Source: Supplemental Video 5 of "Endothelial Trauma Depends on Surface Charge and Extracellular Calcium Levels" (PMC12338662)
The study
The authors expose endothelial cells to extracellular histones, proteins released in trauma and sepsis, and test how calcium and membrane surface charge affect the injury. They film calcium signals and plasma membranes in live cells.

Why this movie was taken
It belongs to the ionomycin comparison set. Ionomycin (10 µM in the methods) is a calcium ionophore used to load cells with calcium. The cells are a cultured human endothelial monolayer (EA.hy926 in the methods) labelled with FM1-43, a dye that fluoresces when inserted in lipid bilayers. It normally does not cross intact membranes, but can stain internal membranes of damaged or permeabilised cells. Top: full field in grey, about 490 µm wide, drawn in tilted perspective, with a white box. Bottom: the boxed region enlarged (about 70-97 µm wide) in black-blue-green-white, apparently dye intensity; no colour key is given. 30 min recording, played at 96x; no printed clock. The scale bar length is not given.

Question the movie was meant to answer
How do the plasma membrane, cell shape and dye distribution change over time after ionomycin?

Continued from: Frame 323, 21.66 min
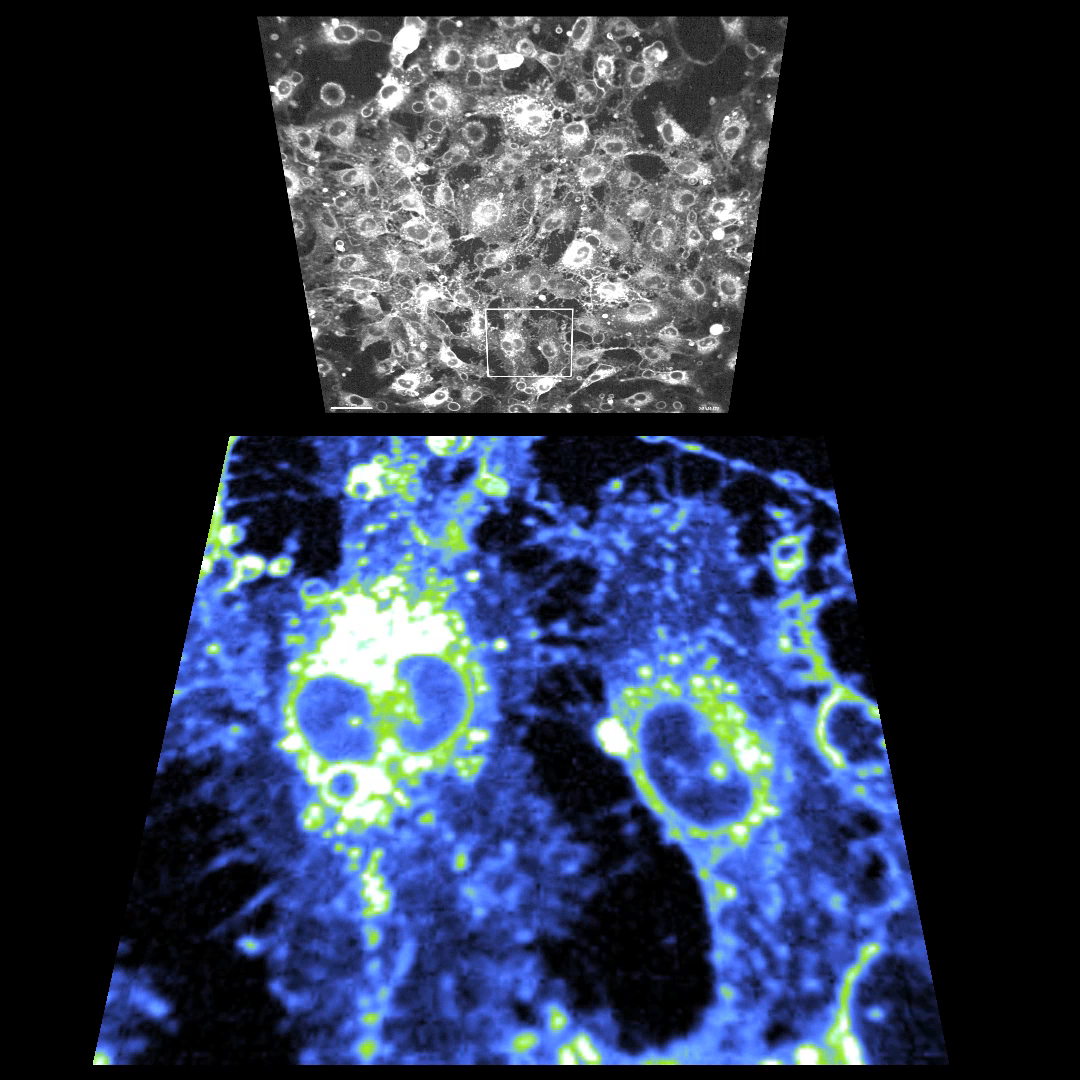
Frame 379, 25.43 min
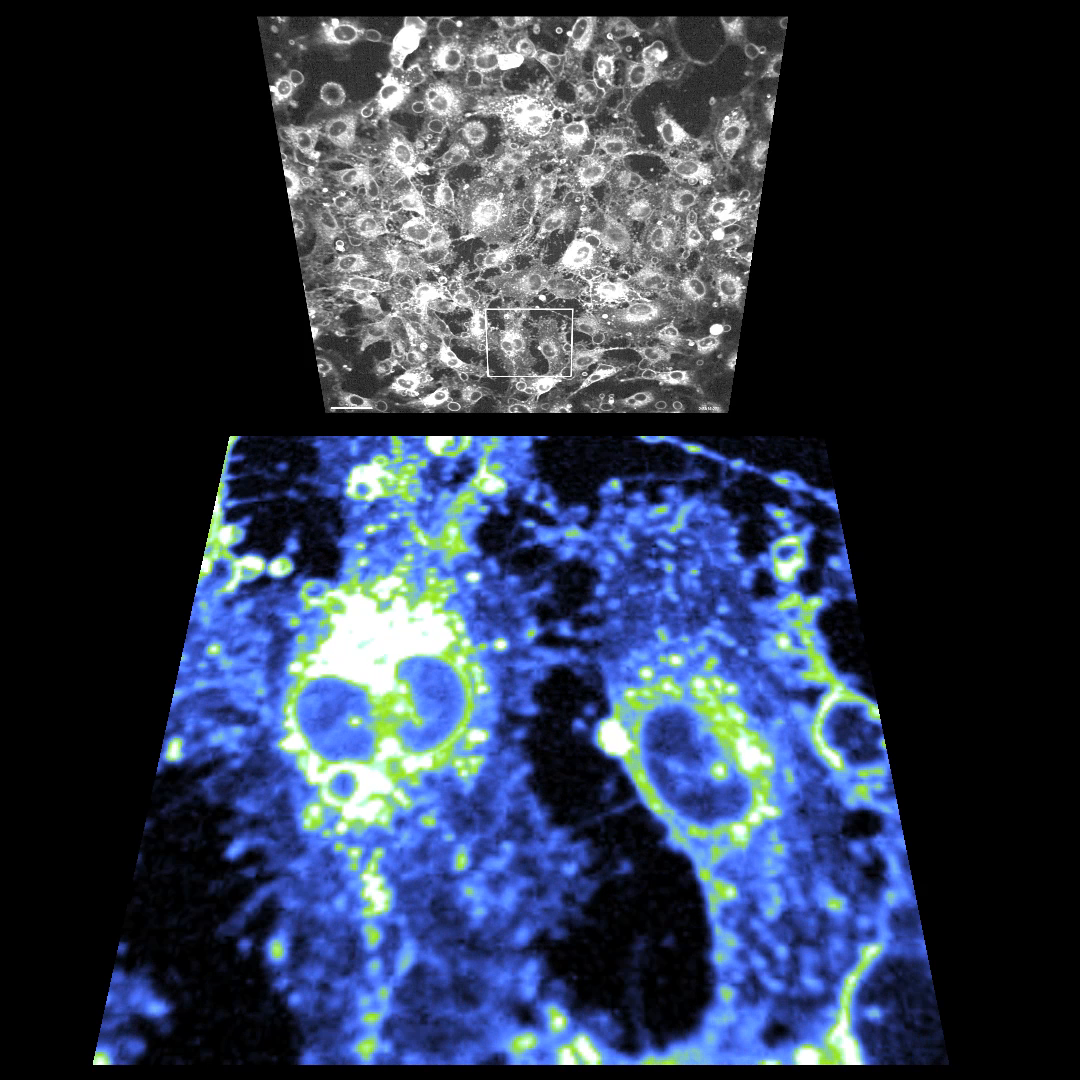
One endothelial cell now abruptly loses its barrier to dye. A rounded, rim-stained cell in a gap elsewhere in the sheet had held a steady signal throughout; at about 25.0 min FM1-43 begins to flood its cytoplasm, and it is still brightening. This step fits sudden permeabilisation exposing internal membranes, although its trigger is not measured. The two enlarged cells do not do this: their nuclei and the saturated juxtanuclear cluster change little, so loading there has slowed or can no longer be read. Blebs in the sheet keep swelling, one from about 10 to 13 µm.

The enlarged cells keep pulling in their margins, but fine processes change in both directions. Fine strands at the neighbour's far edge largely disappear, leaving short, bright-tipped stubs, and the upper openings clear further. Along the outer gap, a bright spot at the margin of the cell with the paired nuclei shifts inward, probably membrane bunching at a retracting tip. A thin strand now crosses the cleft below the neighbour's nucleus, and a faint one appears in the lower gap; they could be new filopodia or old tethers lifted into focus.

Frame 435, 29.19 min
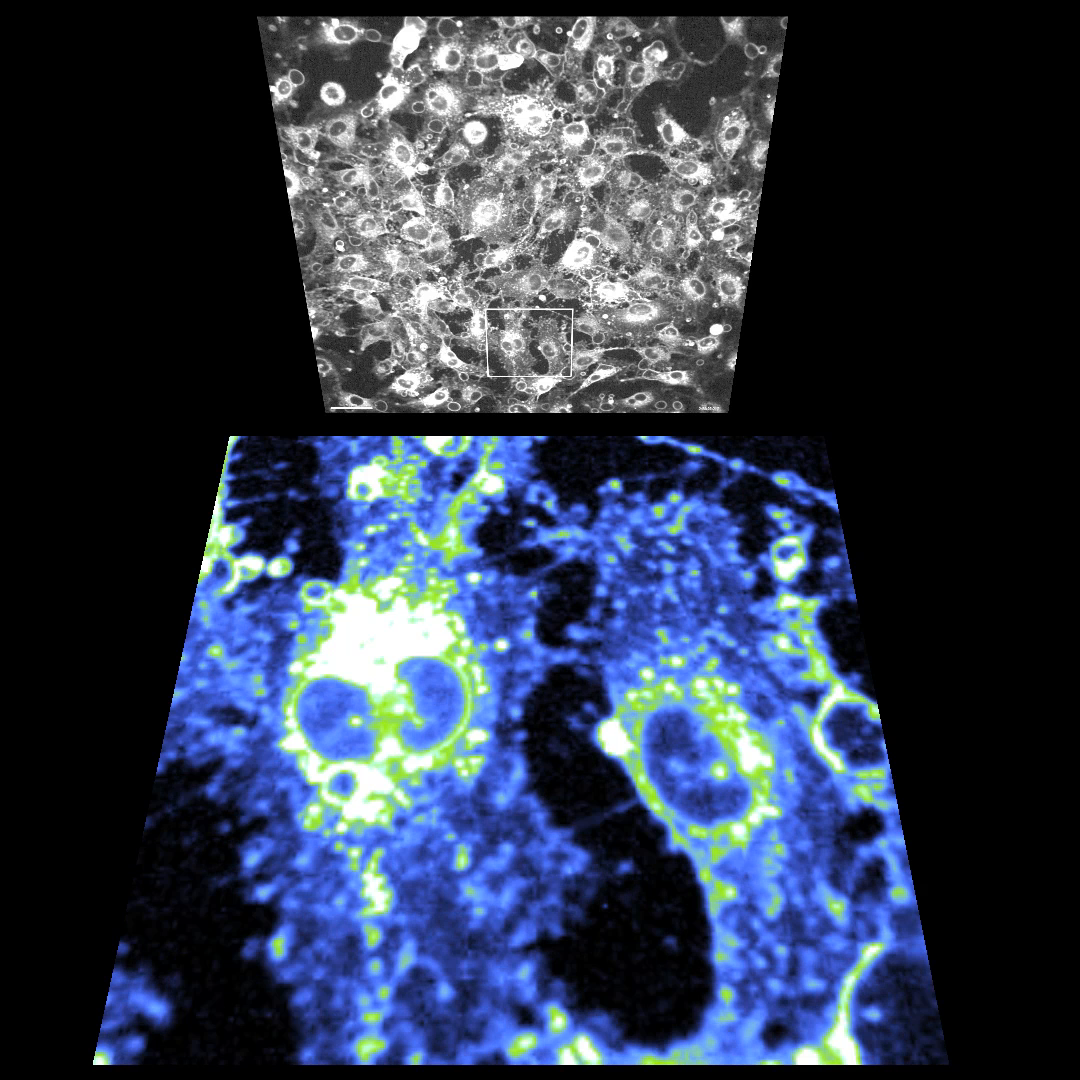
A second endothelial cell abruptly loses its barrier to dye, while the two enlarged cells do not. Near the rounded cell that began to fill at about 25.0 min, and which now becomes intensely bright, another rounded, rim-stained cell holds a steady signal until about 28.0 min and then floods within roughly a minute, leaving a dim centre that is probably its nucleus. This step-like, cell-by-cell gain fits sudden membrane permeabilisation exposing internal membranes to FM1-43, probably once calcium load or tension exceeds repair, though the trigger is not measured. It differs from the gradual perinuclear loading in the rest of the sheet, so the two probably reflect different routes of dye entry.

In the enlarged cells, FM1-43 stays nearly steady in the nuclei and saturated cluster. The cell with the paired nuclei keeps drawing in its outer fringe: processes shorten or vanish, though the gap itself widens little. The faint strand in the lower gap disappears, so it was transient, whereas the thin strand below the neighbour's nucleus persists. Blebs across the sheet stay inflated and some still enlarge slightly, so neither margin retraction nor blebbing needs whole-cell permeabilisation.

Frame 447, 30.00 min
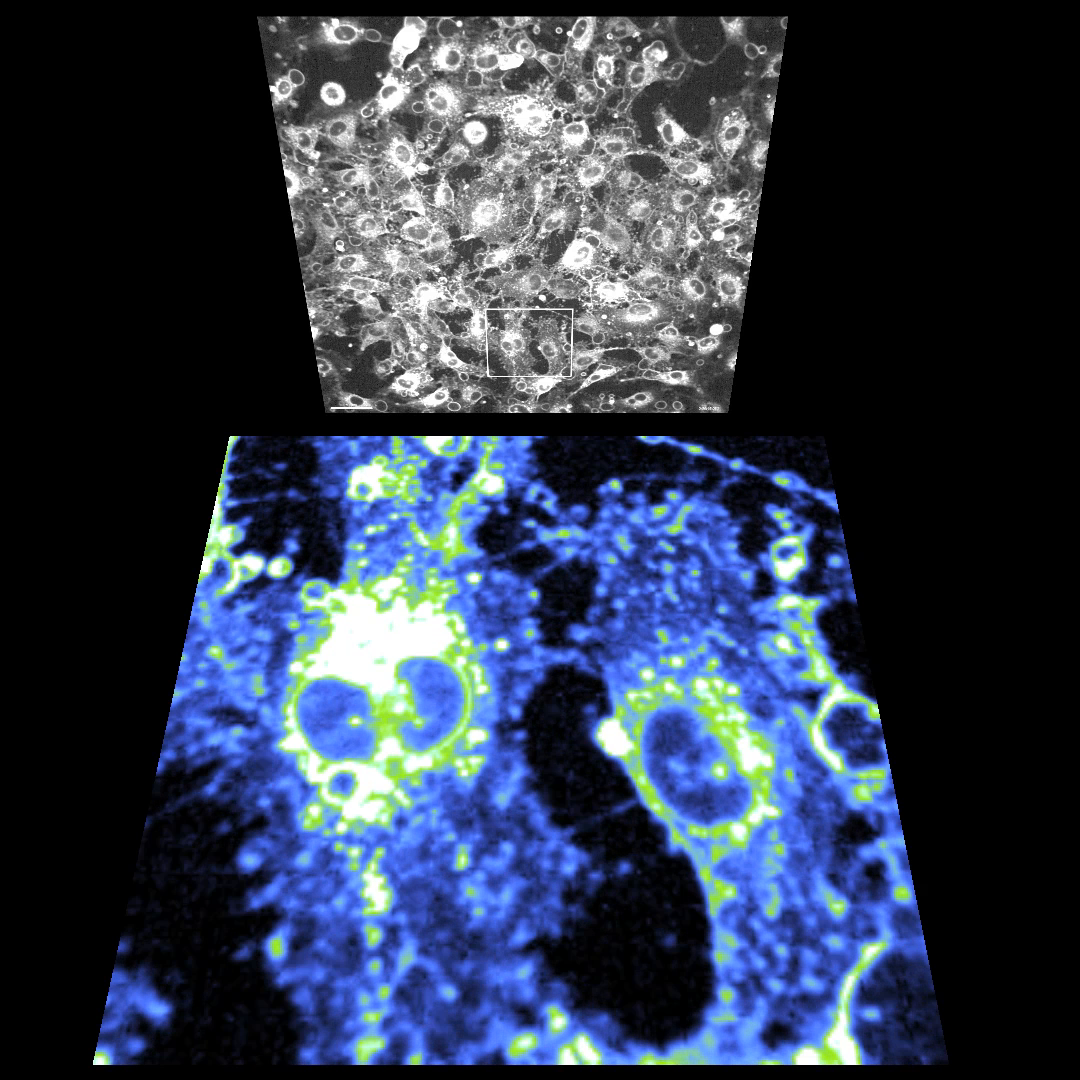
The endothelial cells do not visibly change state in these last 50 seconds, so the recording ends in a slow, uneven injury rather than a general collapse. In the enlarged pair, FM1-43 stays level in the nuclei and the saturated juxtanuclear cluster, the ring-shaped vacuole keeps its shape, and the thin strand below the neighbour's nucleus still spans the cleft. The two cells that filled abruptly elsewhere stay bright, and I see no further cell join them. Blebs remain inflated across the sheet, the largest about 14-16 µm wide.

Over the half hour, blebs formed and enlarged without collapsing, lamellae withdrew, and labelled internal membrane accumulated while these two cell bodies stayed spread. That fits a calcium load that frees membrane from the cortex, keeps the cortex from re-forming, alters membrane traffic and probably makes some membranes slowly leaky, with outright permeabilisation in only two cells seen here. Without a calcium signal, an actin marker or an untreated sheet in this movie, ordinary dye uptake and motility cannot be subtracted.

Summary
An endothelial sheet holds a barrier through spread cells, junctions and sealed membranes. Ionomycin is expected to load the cells with calcium, which can alter cortical tension, membrane traffic and lipid order. At 0 min most cells were flat and excluded FM1-43 from their nuclei, though gaps, puncta and a few damaged cells already existed. From about 2 min, cells across the sheet raised dye-outlined blebs, which grew over minutes to roughly 8-16 µm; none of those followed retracted. By 7 min puncta were denser and thin margins were fraying. Between 7 and 18 min, labelled internal membrane rose most: the cell with paired nuclei filled its juxtanuclear region and its nuclear rims sharpened, while its neighbour gained less. Between about 14 and 25 min the lamella and tethers between these cells largely cleared, and later processes still came and went. At about 25.0 and 28.0 min two already rounded cells elsewhere abruptly filled with dye. At 30 min both enlarged cell bodies remained spread. Endocytosis and slow leakage probably both contributed to the gradual loading.

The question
The movie answers this partly. Plasma membrane and cell shape change in two ways: lamellae withdraw and tethers thin at the margins, and blebs form, enlarge and persist across the sheet (from 3.83 to 30.00 min). The enlarged cell bodies stay spread, so the full field shows the blebbing better than the enlarged pair. Dye distribution shifts from faint, scattered membrane signal to strong perinuclear and nuclear-rim signal (0, 7.13 and 17.89 min), then slows, partly because the display saturates (25.43 and 30.00 min). Abrupt whole-cell staining appears in only two cells. Without a calcium signal, an untreated sheet or the time of drug addition, cause is not established.

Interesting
First, the blebs are long-lived. In colorectal cancer cells a calcium ionophore prolongs bleb expansion, enlarges blebs and makes them fuse [PMC7817837], and in lymphoma cells ionomycin disrupts the actin cytoskeleton within 10 min [PMC3918691]. Sustained calcium may therefore stop the cortex re-forming under each bleb here; my confidence is moderate. The round profile beside the neighbour is probably one too, but the edge of the enlarged view cuts it off. Imaging actin and calcium, then chelating calcium, would test this.

Second, the two cells that filled suddenly were already rounded with a stained rim at 0 min and held a steady signal until the step. Poor adhesion or earlier injury may lower the threshold for permeabilisation; my confidence is moderate for the association but low for the cause, with two cells. Tracking many cells with propidium iodide and a calcium indicator would test it.

Third, one of the paired nuclei looks increasingly indented beside the bright cleft, and spots within nuclei sharpen. Crowded organelles may press on the nucleus, or dye may reveal existing envelope folds; my confidence is low. Imaging lamin, ER and lysosome markers, with and without endocytosis inhibitors, would separate these and test the dye's route.

